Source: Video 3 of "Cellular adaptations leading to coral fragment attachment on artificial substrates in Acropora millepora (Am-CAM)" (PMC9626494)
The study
The authors cut adult colonies into branching fragments, let them recover for two weeks in aquaria at 25 °C, placed them against an artificial substrate, and followed the contact sites by live time-lapse, electron microscopy and confocal autofluorescence.

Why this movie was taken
It follows living soft tissue where a fragment touches its substrate. The substrate was either an opaque black ceramic plug or, in five extra trials, a clear glass slide that gives a view of parts the plug hides; which one appears in each shot is not stated. A portable light microscope looked through the aquarium wall under LED lighting. No stain, marker or genetic change is described for the live imaging, so the blue colour should not be read as a reporter. The movie seems to be edited from more than one shot, with text overlays. In general, images were taken every 2 min for up to 28 days and played at 15 frames per second; the times of these shots and the scale are not given.

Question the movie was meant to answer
How do the shape, size and movement of the coral's soft tissue at the contact with the substrate change over time, if at all?

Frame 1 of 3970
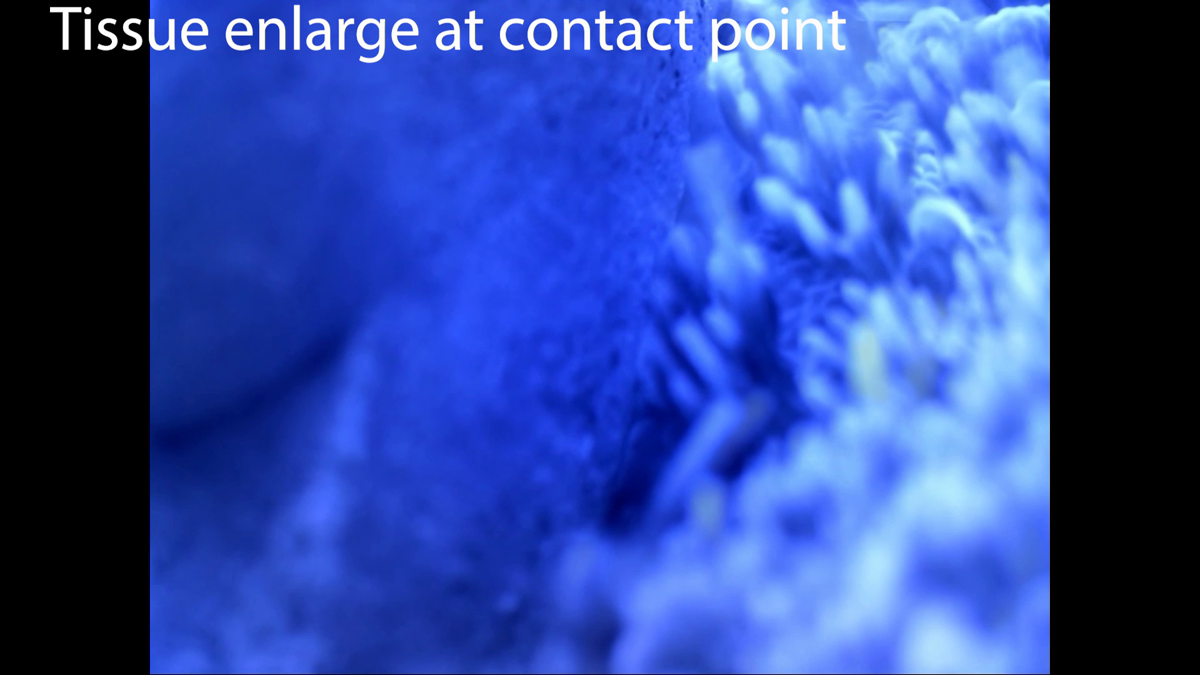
The system is the living margin of an *Acropora millepora* fragment where it meets foreign ground. A thin, continuous sheet of tissue, the coenosarc, joins the polyps over a porous aragonite skeleton. It consists of an outer epidermis, a jelly-like mesoglea and an inner gastrodermis housing symbiotic algae, while a calcifying epithelium beneath builds skeleton. Connected gastrovascular canals share fluid among polyps, so coral tissue can change shape within minutes by muscle contraction and fluid pressure, whereas growth and skeleton building take days. Branching corals depend on this tissue to reattach after breakage, and the experiment asks whether it swells, moves or spreads when it touches a surface.

At the start, the fragment's polyps are expanded along the boundary: crowded, blunt, finger-like tentacles stand in crowns and face the smoother, mottled surface that is probably the substrate. The coenosarc between them shows only in places, as a scaly relief and a rounded lip over skeleton. The tentacles nearest the boundary remain separate, with dark recesses between them, so no obvious continuous tissue cushion bridges the contact yet, although blur hides the nearest part. The overlay announces enlargement, but one frame cannot show it; this is the baseline. Without a stain, brightness mainly reflects lighting and tissue optics, not gene activity.

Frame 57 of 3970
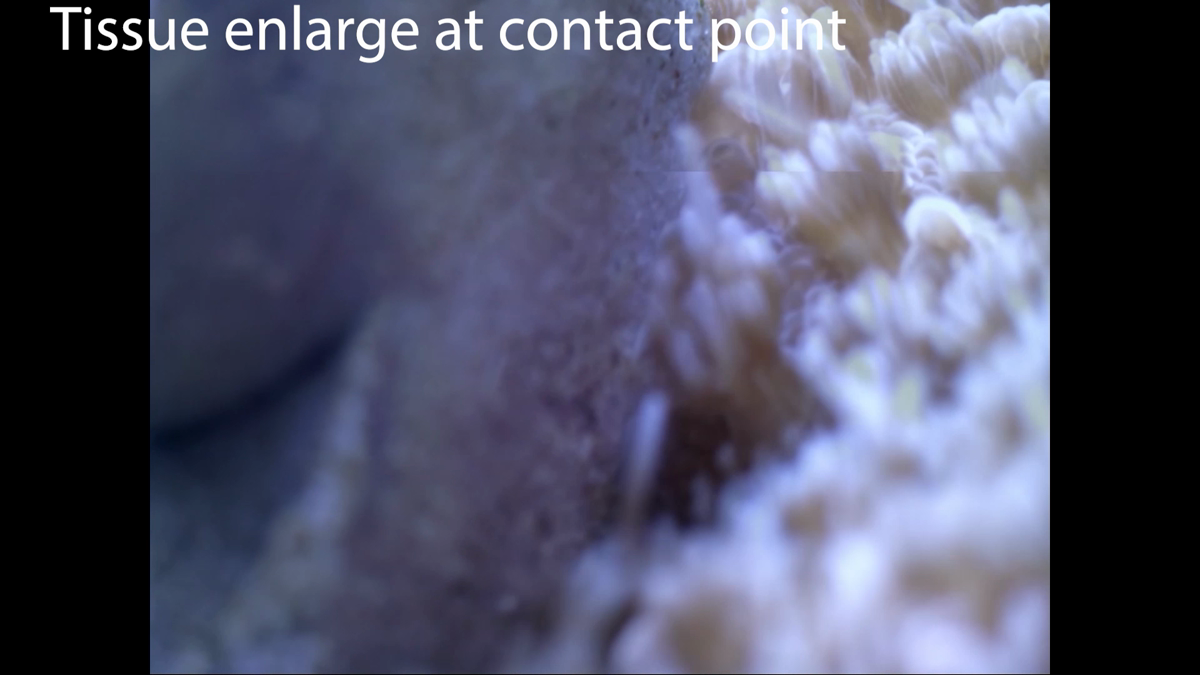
The polyps bordering the contact are actively flexing and partly withdrawing, while the tissue between them shows no clear advance onto the substrate. The tentacles repeatedly bend, regroup and change length, whereas the scaly relief and rounded lip between them, probably coenosarc over skeleton, stay in place. The polyp nearest the boundary starts with separate, slender tentacles, draws its crown in late in the interval, then shows short, bunched tips again over a brown column.

In cnidarians, epithelial muscle cells work against fluid in the gut cavity: longitudinal contraction shortens a tentacle, and relaxation with refilling extends it. That suits this reversible movement better than growth does. The lighting shifts from blue toward white, which could influence polyp behaviour, though movement began before it. The shift also reveals the brown tissue, probably coloured by symbiotic algae, so this is not new pigment. Enlargement at the contact is not yet evident.

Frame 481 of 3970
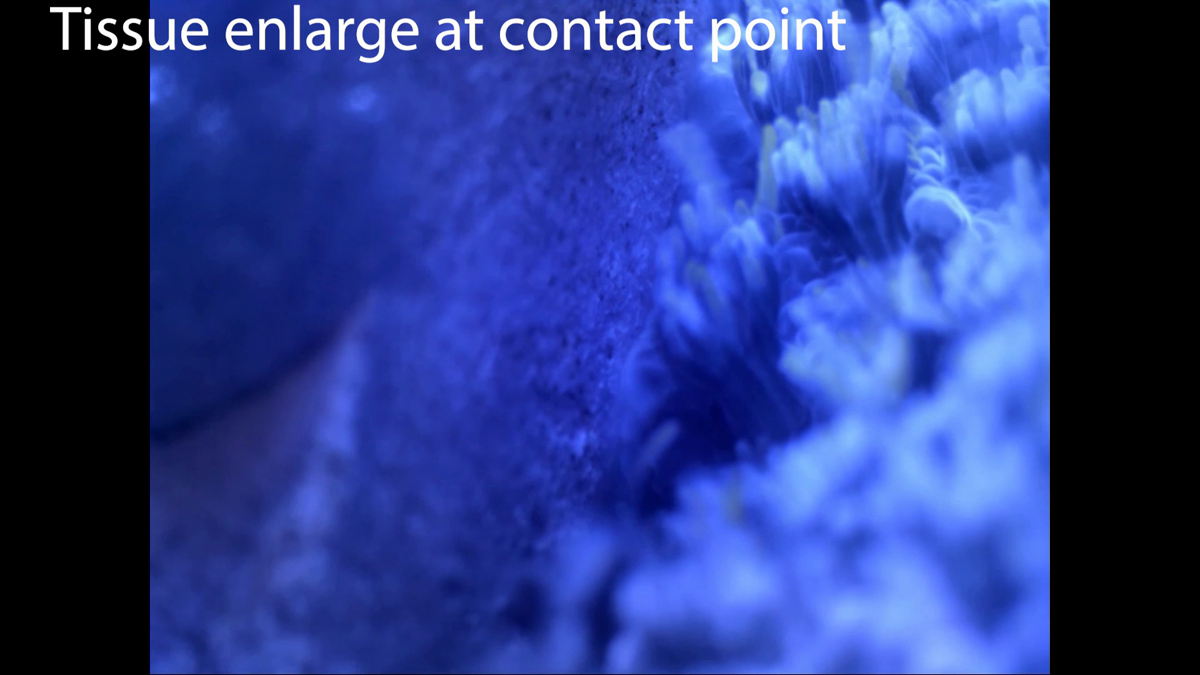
The polyps bordering the contact keep extending and withdrawing, but the connecting coenosarc shows no lasting advance or swelling. The strongest event comes early under white light, when the polyp nearest the substrate draws in its whole crown and closes to a low, ringed mound, then stands with a full crown again a few views later. While it is down, a scalloped coenosarc margin lies exposed beside the substrate, with a thin dark slit along much of it, so tissue is close to the surface there without visibly gripping it. A lone tentacle beside the substrate stays out for much of the interval, disappears, then returns shorter, while the rounded lip and scaly relief hold their places. This reversibility supports muscle contraction and hydrostatic refilling rather than growth.

The lighting now ramps smoothly from blue to white and back, repeatedly, as aquarium lamps do at dawn and dusk. Each cycle is therefore probably a day with its dark hours left out. Tentacles are extended in both lights, so light alone does not explain their posture, although many corals adjust polyp expansion to light, feeding and touch. Small beads that appear along the boundary in white light are probably gas bubbles, perhaps photosynthetic oxygen from algae in the coral or on the substrate; trapped air is also possible. The enlargement announced by the overlay is still not established here.

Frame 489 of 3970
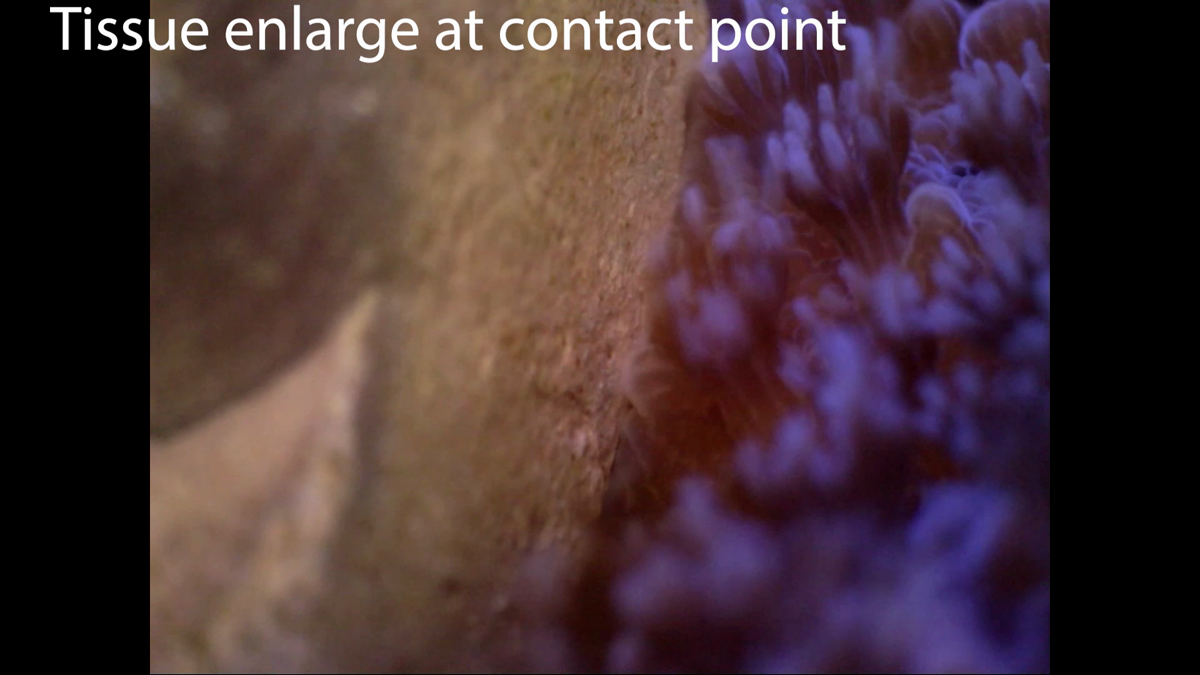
The polyps meet a change of lamp, while the coenosarc at the contact shows no convincing enlargement. A warm light now comes mainly from the substrate side and leaves the coral in half shade, with weak blue light still catching the tentacle tips. The broad, crowded crowns in the foreground appear as smaller, separate clusters. Some tentacles have moved, but most of the apparent shrinkage could come from the new light direction, so contraction is only a possibility. The polyps further back stay expanded and the rounded lip keeps its place, so this is not a colony-wide withdrawal.

The warm light separates dark columns from pale tentacle tips. Dense symbiotic algae probably absorb light in the columns, while the tips may hold fewer algae and scatter more light or contain fluorescent host proteins. A pale, ridged fan now shows against the substrate beside the nearest polyp. It could be expanded coenosarc at the contact, but an indistinct pale area was already there, so better contrast may simply reveal it. If it is tissue swelling, it should persist and enlarge.

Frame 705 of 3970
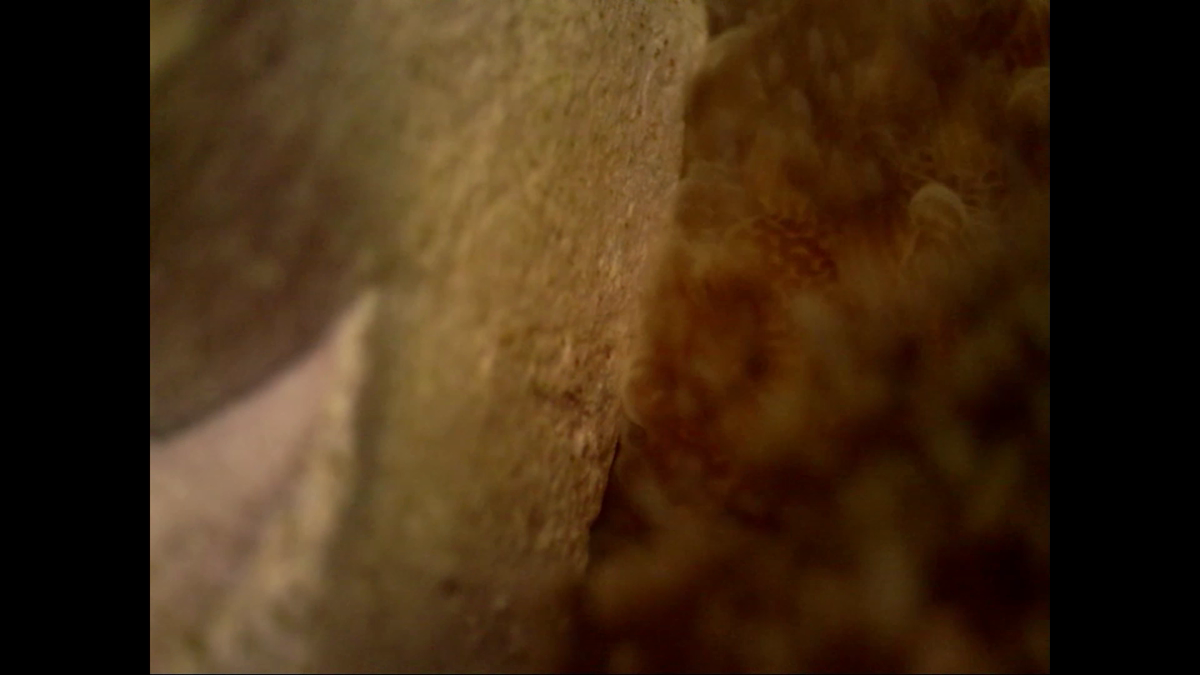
The polyps along the contact withdraw and refill many times over, showing that their cycle continues without the blue or white daytime light. The warm lamp stays steady after the blue light fades out, so this is probably night, filmed with an extra lamp. Early on, the polyp nearest the substrate draws in completely and exposes the flat, scaly tissue around it, then spreads its crown again by the next views. Late in the interval it sinks to a low brown mound, partly reopens, sinks again, and is once more a crown of separate tentacles at the end. Polyps behind it also flatten and rise, though not all in step. Repetition under constant light argues against a reflex to a light change; spontaneous contraction, feeding or disturbance could drive it. The true time step is uncertain.

With the tentacles down, the coenosarc shows a smooth, rounded, translucent lobe resting against the substrate. The pale fan seen earlier persists as part of this edge, which favours soft tissue over better contrast alone. However, its edge has barely advanced, and a dark gap just below it opens and closes. Flexible tissue is probably being inflated or repositioned there; lasting enlargement or attachment is not yet shown.

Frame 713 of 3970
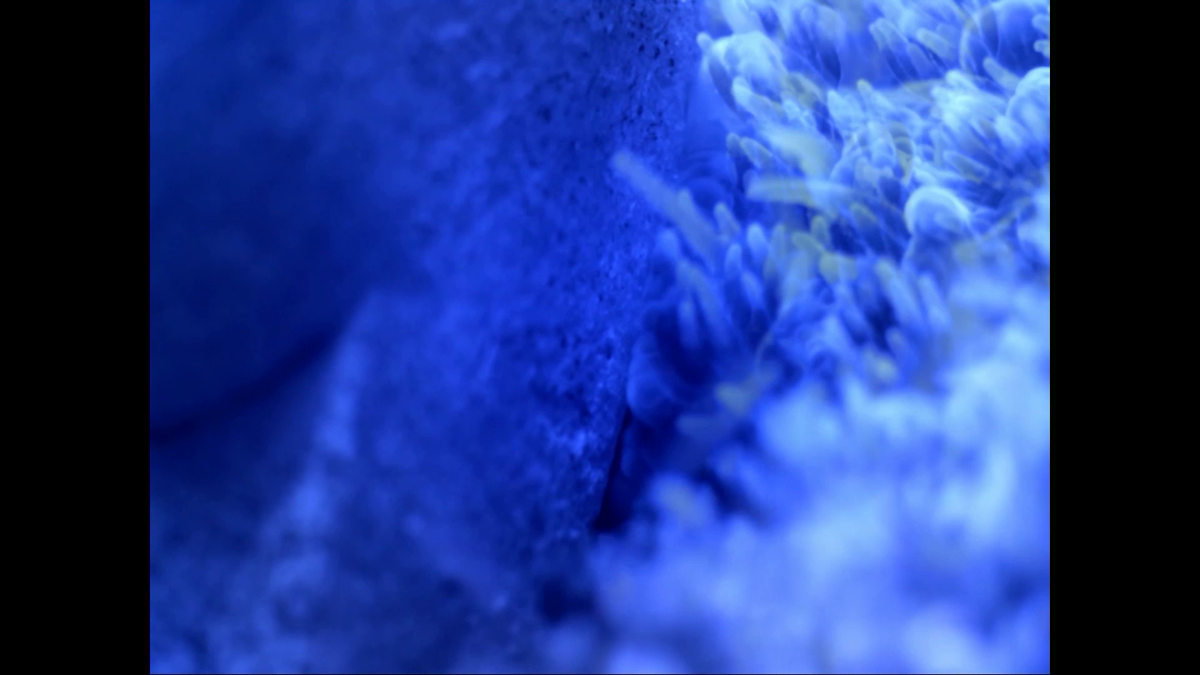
The polyps stand expanded as the blue light returns: nearly all those along the contact have tentacles spread, so the low states seen under the warm lamp were reversible withdrawals rather than damage. The crown nearest the substrate is again a cluster of separate fingers, and one slender tentacle reaches across the edge of the substrate. Relaxing muscles and fluid moved into the hollow tentacles, probably from the shared gut cavity and by cilia drawing in seawater, would explain such refilling.

The blue light probably marks dawn. It need not have caused the expansion, because the polyps had also risen between withdrawals under the constant lamp. The lighting switches abruptly here and successive exposures are blended, so time may be missing and the speed of refilling cannot be judged.

The coenosarc behaves differently. Its rounded lobe stays against the substrate in nearly the same place, while the dark gap below remains open. Polyp inflation has therefore not yet carried the contact margin forward.

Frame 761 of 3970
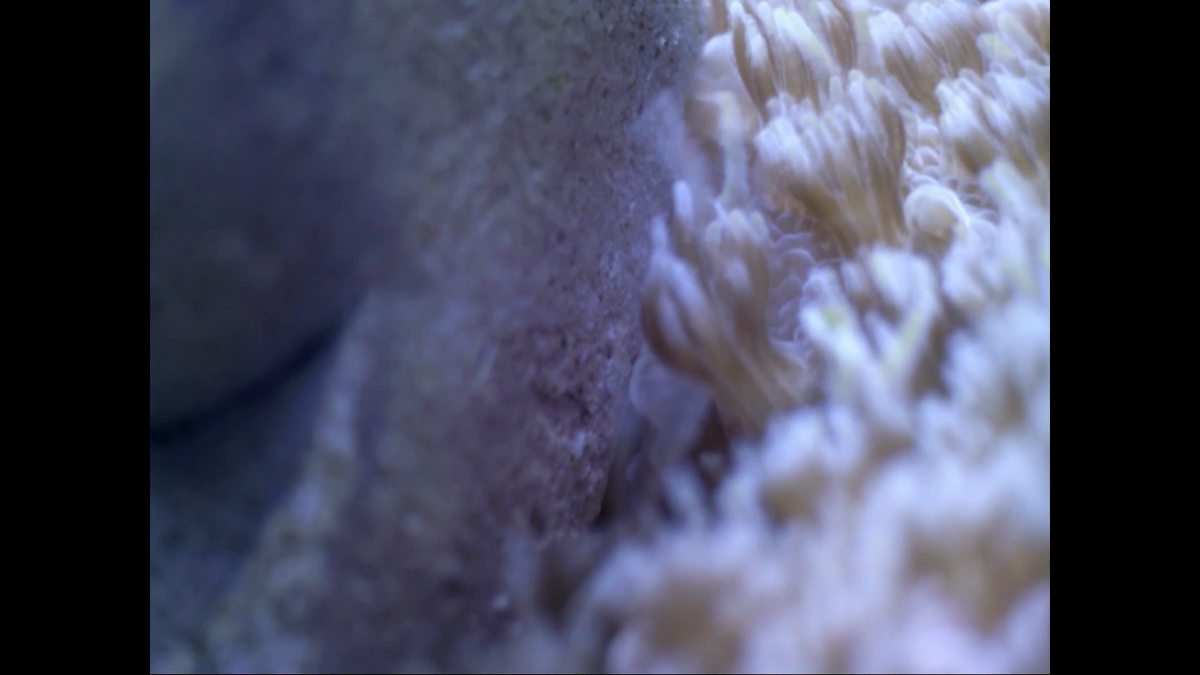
The polyps stay largely inflated through the return of broader-spectrum light, which weakens light switching as the direct trigger for withdrawal. The polyp nearest the contact stands as a tall brown column crowned by separate, pale-tipped tentacles, and its neighbours do the same. Pale lines down the columns are probably mesenteries, the internal partitions whose muscles shorten the polyp, seen through stretched, translucent walls. Holding this height needs a filled gut cavity and relaxed longitudinal muscles. A slender tentacle swings past the contact gap and away again more than once, so individual tentacles still move, perhaps probing or catching particles.

The coenosarc keeps its translucent lobe against the substrate below the crown, with little clear advance, and tentacle movement and blended exposures make the gap's width uncertain.

This time the light ramps up smoothly from blue to white, like a dawn, so the tall posture belongs to early day here.

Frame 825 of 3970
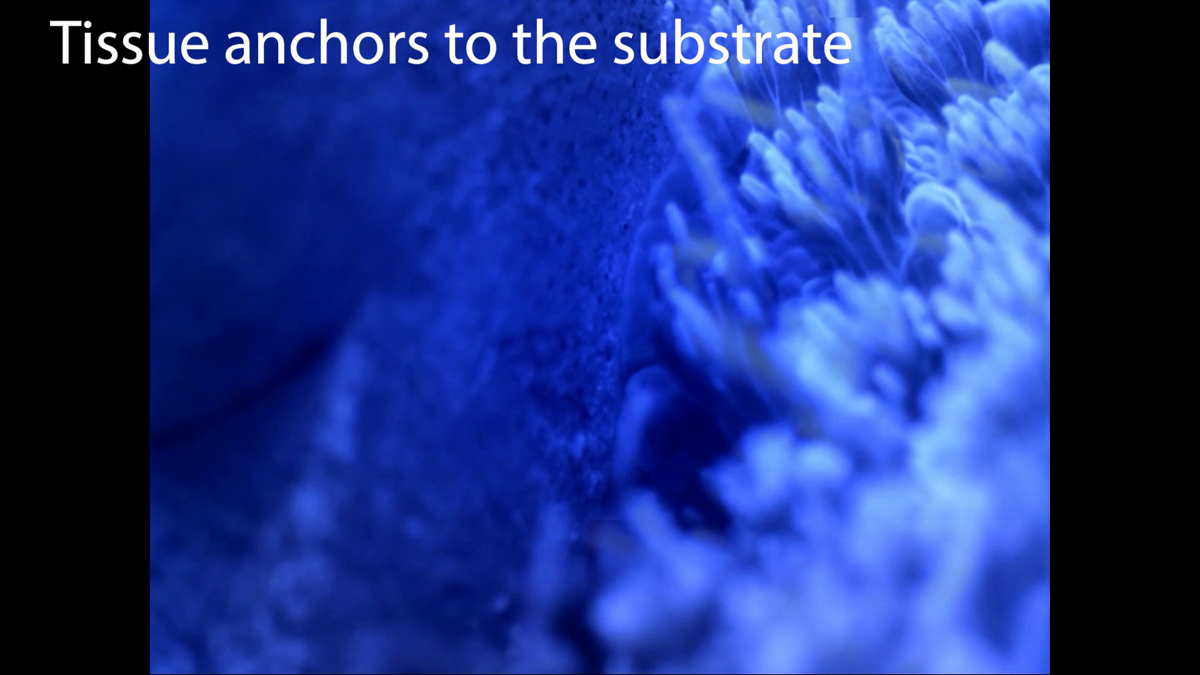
The coenosarc makes its first visible gain at the substrate, and the polyps above it withdraw and refill twice around that gain. The polyp nearest the contact folds down early with its tentacles coiled over it and soon stands again. Later nearly every polyp in view shrinks to a tight rosette of stubby tentacles. With the crowns down, a narrow dark slit still separates the upper margin from the substrate. In the next views, under blue light, a thin, curved rim follows the substrate above the lobe and covers that slit. The rim lies forward of the old edge by about a quarter of a crown's width, so soft tissue has moved over the surface, although the lighting changes abruptly between the two states and some time is probably missing.

The lower lobe is rounder and also pressed to the substrate. Pressure of this kind could lead to a hold by mucus or adhesive secretion from the epidermis, as the overlay's anchoring implies, but firm attachment is not shown; tissue tethered to skeleton would also stay put.

The colony-wide withdrawal fell in full white light and the early one involved mainly the contact polyp, so no single light cue explains both.

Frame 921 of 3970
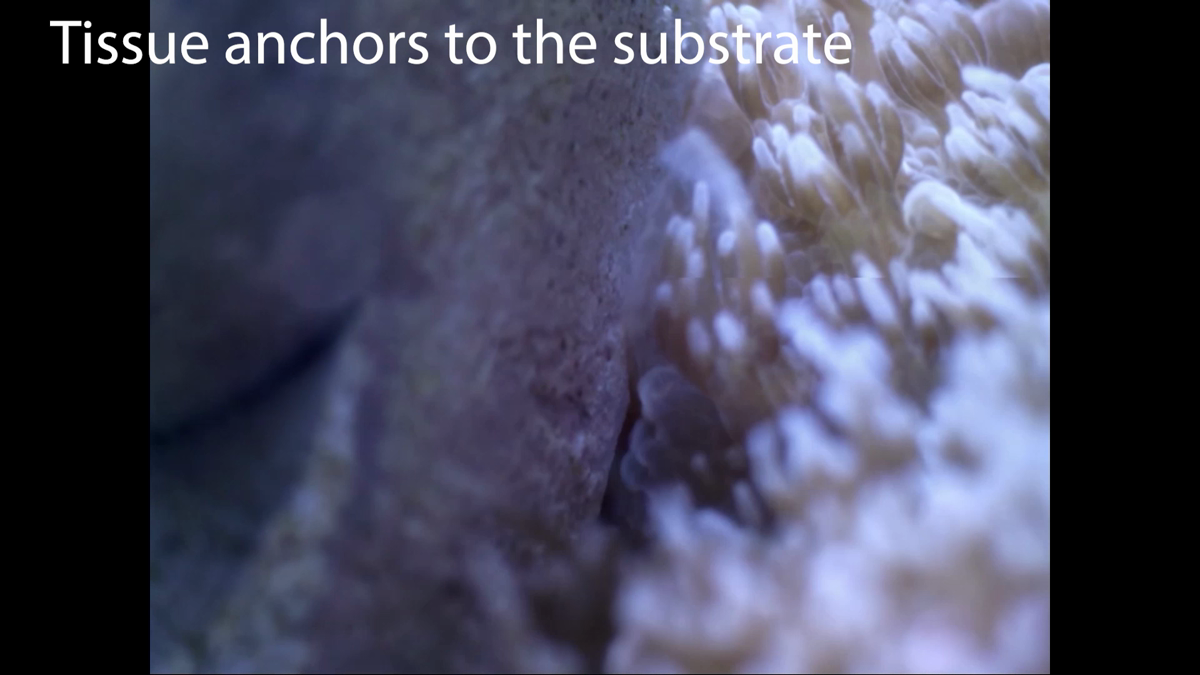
The soft tissue at the contact is still mobile: its lower lobe inflates against the substrate, pulls back, spreads again and then withdraws a second time. The lobe starts smooth and rounded, shrinks into a knobbly, folded mass, refills to a smooth edge, and ends puckered with a dark gap beside it. The lower lobe is therefore pressed against the substrate rather than firmly anchored. The thin translucent rim above it still follows the surface, so any attachment is probably patchy and may begin there.

Each reversal occupies only a few views within one light cycle, too fast for growth. Local muscle contraction and fluid leaving the lobe would fold its surface this way. Neighbouring polyps keep their tentacles out, so the colony has not deflated generally. The first withdrawal came under largely blue light and the refilling under whiter light, so better visibility does not explain the cycle. Repeated pressing could help tissue find a hold, but that is a guess.

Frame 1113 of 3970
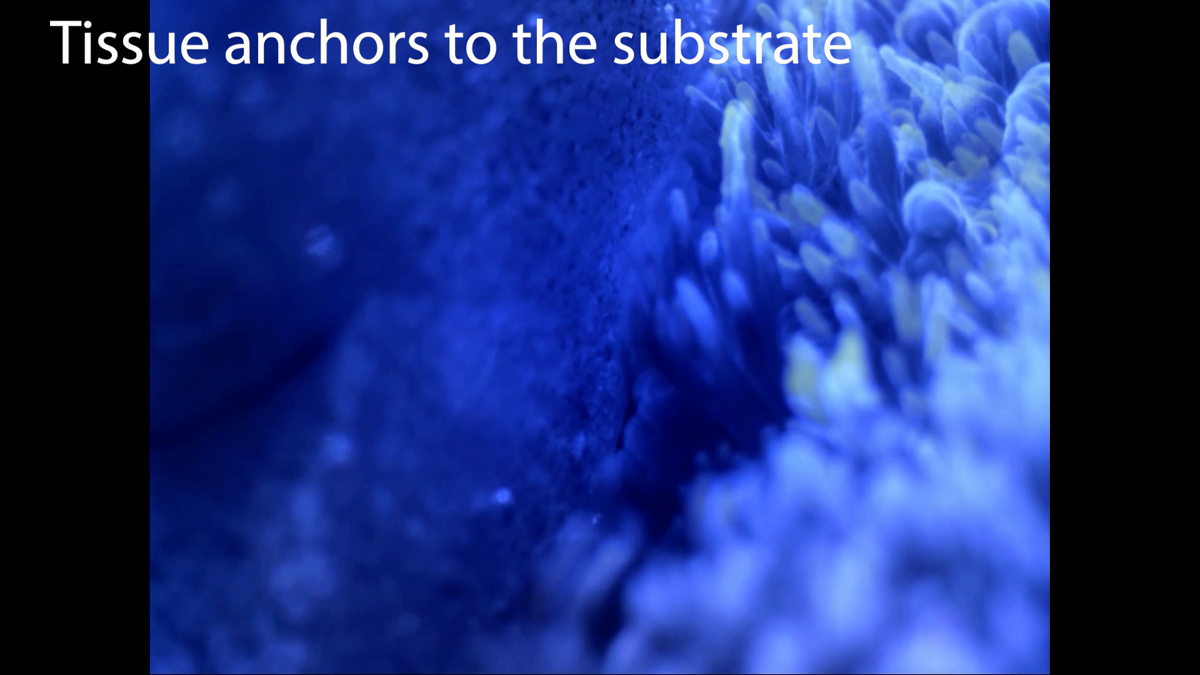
The coenosarc keeps its upper translucent rim against the substrate while the polyps above it withdraw and refill, so tissue contact here does not depend on polyp inflation. Midway through, every crown shortens to a stubby rosette. The neighbours are tall again almost at once, but the polyp at the contact stays closed through the next few views and refills later. A second broad withdrawal follows, in which the contact polyp keeps slender, bent tentacles while its neighbours have drawn in, before all stand out again as the light turns blue. Muscle control is therefore at least partly local.

Both withdrawals fall within one unbroken white phase, so they are not tied to a light change; feeding, touch or spontaneous contraction could cause them.

The lower lobe broadens again from its puckered state and presses near the surface, but later looks folded, and a dark slit still remains beside it under blue light. Its hold is therefore still reversible. The rim's persistence is compatible with local adhesion, probably by epidermal mucus or secretions, though support from the underlying skeleton could also keep it there.

